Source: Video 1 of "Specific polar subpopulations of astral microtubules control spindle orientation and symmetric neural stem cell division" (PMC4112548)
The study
The authors image dividing neural stem and progenitor cells in the developing mouse neocortex, in living slices and fixed tissue, to study how the mitotic spindle is oriented and how this relates to the type of division.

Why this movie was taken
It is a representative example of a proliferating apical progenitor, a neural stem cell that divides at the ventricular surface. The tissue is a living coronal slice of dorsolateral telencephalon from an E14.5 Tis21::GFP mouse, with no drug treatment mentioned. Tis21::GFP marks neurogenic divisions; proliferating progenitors are GFP-negative. The single greyscale panel shows DNA (vital dye Hoechst 33342); the chromosome plate is used to report spindle orientation. Neighbouring nuclei are also stained. Frames are 3 min apart; the caption gives 18 min in total, although the file has 8 frames, so the exact span is unsure. No clock, scale bar or labels are visible in the two frames checked. In the matching figure the ventricular surface is drawn horizontally; it is not marked here.

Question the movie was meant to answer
How is the chromosome plate of this cell oriented over time during mitosis?

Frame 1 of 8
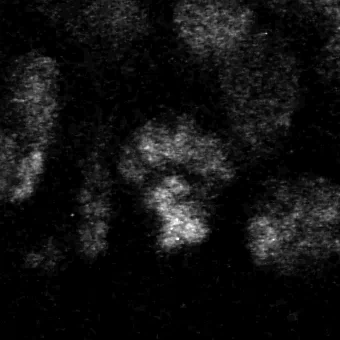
The cell at the centre is an apical progenitor that has just entered mitosis, probably in prometaphase: its chromatin is brighter and more compact than the diffuse Hoechst staining of its neighbours, yet it is still lumpy and bent rather than a flat plate. These neural stem cells span the neocortical wall, moving their nuclei away from the ventricle for S phase and back to divide at the apical surface. The nucleus-free space just beyond the chromosomes is probably the ventricle, so this cell appears to have completed that return. A dimmer, curved interphase nucleus arches over its basal side, probably pressed against the rounded mitotic cell.

As microtubules capture the kinetochores, the chromosomes gather midway between the spindle poles, so a plate seen edge-on reports a spindle at right angles to it. A plate perpendicular to the ventricular surface means a spindle parallel to it; in other work, such divisions tend to share apical membrane between both daughters, while tilt can make inheritance unequal. The movie asks how steadily this proliferating (Tis21::GFP-negative) progenitor holds its plate. The chromatin is already longer along the apicobasal direction, hinting at a planar spindle, but without a formed plate or labelled poles its orientation remains provisional.

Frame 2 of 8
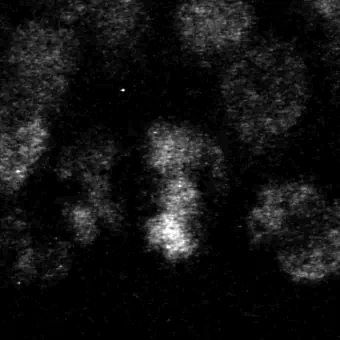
The progenitor is still in prometaphase, gathering its chromosomes but not yet holding them in a flat plate. Over about 3 min the bent mass straightens into a column along the apicobasal direction, its apical part becoming more compact and brighter. The main change is basal: part of the broad arch is replaced by a narrower cap, continuous with the column and about as bright as its middle, leaving only a dim lobe to one side. That cap is brighter than the neighbouring nuclei, so it probably contains condensed chromosomes joining the plate, while the lobe is more likely the interphase nucleus. Growing and shrinking microtubules, with kinetochore motors, are probably shuffling chromosomes toward the spindle's midzone.

The compact apical chromatin swings by about 30°, from leaning one way to leaning slightly the other. This could be early spindle rotation, driven by dynein pulling on astral microtubules, but uneven chromosome gathering would look the same, and a shift in focal plane could contribute, since neighbouring nuclei change outline too. A planar spindle remains likely but unproven.

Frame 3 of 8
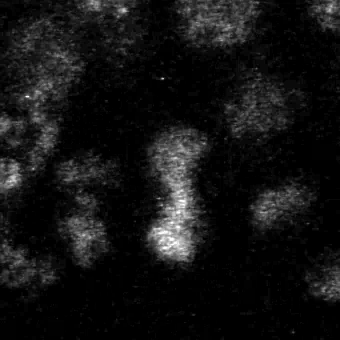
The progenitor is still congressing its chromosomes, now approaching metaphase: its chromatin is drawn into a more continuous, narrower band through the middle of the column, while the apical end remains a broad, bright clump. Sister kinetochores are probably becoming attached to opposite poles, pulling their chromosomes into line. The broad end suggests that some are not yet aligned, and in other cells unattached kinetochores delay anaphase through the spindle checkpoint.

The band stays within about 5° of apicobasal over these 3 min, and its apical end hardly moves. The swing suggested earlier does not continue, which fits a spindle held roughly planar, probably by cortical dynein pulling on astral microtubules, though rotation out of the image plane would be missed.

The basal cap has lost its dim lateral lobe and merges smoothly with the band. It stays brighter than the surrounding nuclei, which fits loosely gathered chromosomes, although an overlapping nucleus could add to it. Neighbouring nuclei also change outline, so a focal shift may contribute.

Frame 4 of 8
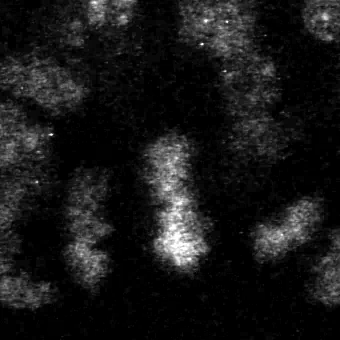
The progenitor is in late prometaphase or early metaphase, still evening out its chromosomes along the forming plate. Over about 3 min the broad basal cap narrows to roughly the column's width and the waist below it fills in. That fits loosely held basal chromosomes being drawn into line, although an overlapping nucleus leaving the focal plane would look similar. The apical end stays wide and bright, so those chromosomes may be unaligned, or the plate may be turned partly toward the viewer there. Sister chromatids have not visibly separated.

The column also tilts by roughly 10°, its basal and apical ends shifting in opposite directions along the ventricular surface. Tissue drift alone would carry both ends the same way, so some spindle rotation is likely, probably from uneven dynein pulls on astral microtubules. Chromosome rearrangement could contribute. My earlier suggestion of a steadily held spindle now looks too strong: it probably rocks, but stays close to planar.

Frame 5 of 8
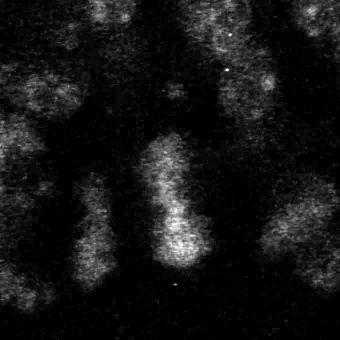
The progenitor remains before anaphase, in late prometaphase or early metaphase, with no gap between sister chromatids along the column. Some kinetochores may still lack stable attachment to both poles, which would keep the spindle checkpoint active, but DNA staining alone cannot show this. The apical chromatin keeps the broad outline it had, while the waist above it narrows again. The filling-in I described last time was therefore not lasting progress in alignment. Neighbouring nuclei also change outline, so a slightly different focal slice may explain much of this.

The column keeps nearly the same lean, about 10° from apicobasal against 7–8° before, without swinging back or clearly rotating further. Forces from cortical dynein on the two spindle poles are probably near balance, holding the spindle close to planar.

A small, faint DNA spot appears well basal to the column. It lies beyond the plate's end rather than toward either presumed pole, so it is more likely the tip of another nucleus than a stray chromosome.

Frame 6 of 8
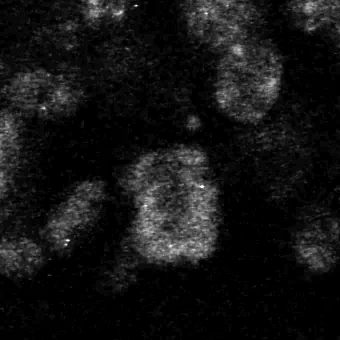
The progenitor has probably just entered anaphase: the single narrow column has become two lateral arms with a darker centre between them, still joined at both ends. In about 3 min the arms come to lie apart along the ventricular surface by roughly 0.4 of the former plate's length. They hold nearly equal amounts of DNA signal and stand nearly parallel, as two sister chromatid sets seen edge-on would. The join is broad and bright apically and fainter basally, probably where trailing chromosome arms at the plate's rim have not yet cleared the midzone. Another proliferating progenitor in this study passes through the same box-like stage within 3 min of an edge-on plate and next shows two separate sets.

The main alternative is a ring of chromosomes turned face-on, which would need about a quarter-turn of the spindle around the apicobasal axis in 3 min. The outline is also clearly narrower than tall, unlike a full face-on ring, though an oblique view remains possible. In either case the spindle would still lie close to parallel to the surface: the line joining the arms is within about 5° of it.

A small DNA spot lies closer to the basal end. If it is the earlier one it moved apically while nearby nuclei barely did, so an unaligned chromosome is possible, but a nuclear tip would look similar.

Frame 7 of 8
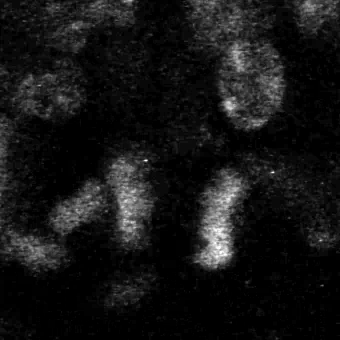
The progenitor is now in anaphase, probably late: its sister chromatids have parted into two compact sets with a clear gap between them and no visible DNA bridge. The joins at both ends of the arms have cleared, which confirms early anaphase over a face-on ring. Over about 3 min the distance between the sets roughly doubles, each moving outward by a similar amount. Shortening kinetochore microtubules and spindle elongation, after separase cut cohesin, probably drive this.

As they part, one set also moves apically and the other basally by similar amounts, so the line joining them turns from near parallel to about 15° off the ventricular surface. Tissue drift alone would carry both sets the same way, so the spindle probably tilts during anaphase, in the opposite sense to the plate's earlier lean; a change in the slice through each set could contribute. The division still stays near planar. The sets splay apart basally by almost 20°, and one bends toward the midzone apically, probably trailing chromosome arms. Both daughters could inherit apical membrane, but the cleavage furrow is unlabelled. The small basal spot is no longer distinct, giving no support for an unaligned chromosome.

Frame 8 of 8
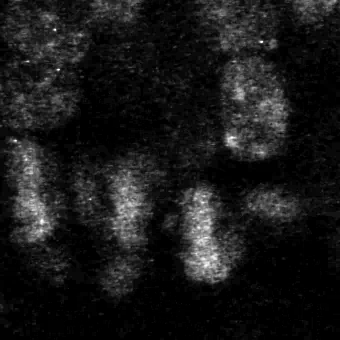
The progenitor has probably reached late anaphase or early telophase, with its two sister chromatid sets still compact and clearly separate. The gap no longer widens: the distance between the sets shrinks by roughly 10%, mainly because one set shifts inward and apically while its sister moves much less. Spindle elongation has probably stalled or ended. Daughter chromatin can settle closer together at mitotic exit, and another proliferating progenitor in this study shows its separated sets drawing together by more than a quarter in 3 min. Here a nearby interphase nucleus also moves apically, about twice as far as the shifting set, and other nuclei enter the focal plane, so local tissue movement could explain part of this.

The sets lose their basal splay and become nearly parallel, each within about 10° of perpendicular to the ventricular surface. The line joining them now tilts a little over 20°, up from about 15°, so the division has become slightly oblique, though still closer to planar. Overall, the plate appears to rock modestly before division mainly along the surface. That would favour both daughters keeping apical membrane, but neither the furrow nor their fate is shown. A faint DNA patch in the gap could be lagging chromatin or an out-of-focus nucleus.

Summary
Apical progenitors divide at the ventricular surface, where microtubules gather chromosomes into a plate across the spindle. Cortical dynein pulling on astral microtubules is known to orient such spindles (PMC8566538). Times assume 3 min per frame, giving 21 min in total; the caption's 18 min would drop one interval.

At 0–3 min this progenitor drew lumpy prometaphase chromatin into an apicobasal column, its compact part swinging by about 30°. From 6 to 12 min it held the column near perpendicular to the presumed ventricular surface, leaning a few degrees one way and then about 10° the other, while the apical end stayed broad and bright. By 15 min two lateral arms, still joined at both ends, surrounded a darker centre. This is probably early anaphase, because another proliferating progenitor in the study passes through the same box-like stage between an edge-on plate and separate sister sets. Anaphase therefore probably began between 12 and 15 min. By 18 min the sister sets were clearly apart, their separation roughly doubled. By 21 min they lay nearly parallel and about 10% closer together, probably in late anaphase or early telophase. Spindle poles, membranes and furrow were never visible.

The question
Largely answered for the image plane. The chromosome plate stayed roughly perpendicular to the presumed ventricular surface, moving from about 3° on one side (frame 3) to 7–8° and then 10–12° on the other (frames 4 and 5), so the spindle was probably near planar. Frames 6 to 8 support this, because the sister sets separate mainly along the surface and each stays close to apicobasal. The plate rocked modestly, but I saw no large rotation towards the surface. The line joining the sister sets did tilt during anaphase, from near parallel to about 15° and then a little over 20°.

Frames 1 and 2 precede a formed plate, so their angles are unreliable. One optical plane misses rotation out of that plane, focal shifts alter outlines, and the surface is inferred from nucleus-free space, whose edge is too irregular here to give an exact slope. A single cell cannot link orientation to proliferative fate.

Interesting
1. The sister sets end offset, one more apical. The line joining them tilts in the opposite sense to the plate's earlier lean. Between 15 and 18 min the sets move in opposite apicobasal directions, which drift alone would not produce, so late spindle rotation or unequal sliding is likely; the later increase could include local tissue movement. The offset is fairly sure, its cause is not. Imaging centrosomes, membrane and chromatin in three dimensions would separate these.

2. The forming plate is broader and brighter apically in frames 3 to 5. Chromosomes may align later there, or the plate may be twisted; an overlapping nucleus could also distort its outline. I have moderate confidence in the pattern and low confidence in the cause. Kinetochore and checkpoint reporters such as Mad2 would test delayed alignment.

3. A small DNA spot lies basal to the chromosomes in frames 5 and 6, and a faint patch lies between the sister sets in frame 8. They could be unaligned or lagging chromatin, but neighbouring nuclei are at least as likely, and nothing shows they are the same object. Confidence is low. Fast volumetric imaging with H2B and a centromere marker, followed by checking daughters for micronuclei, would decide.

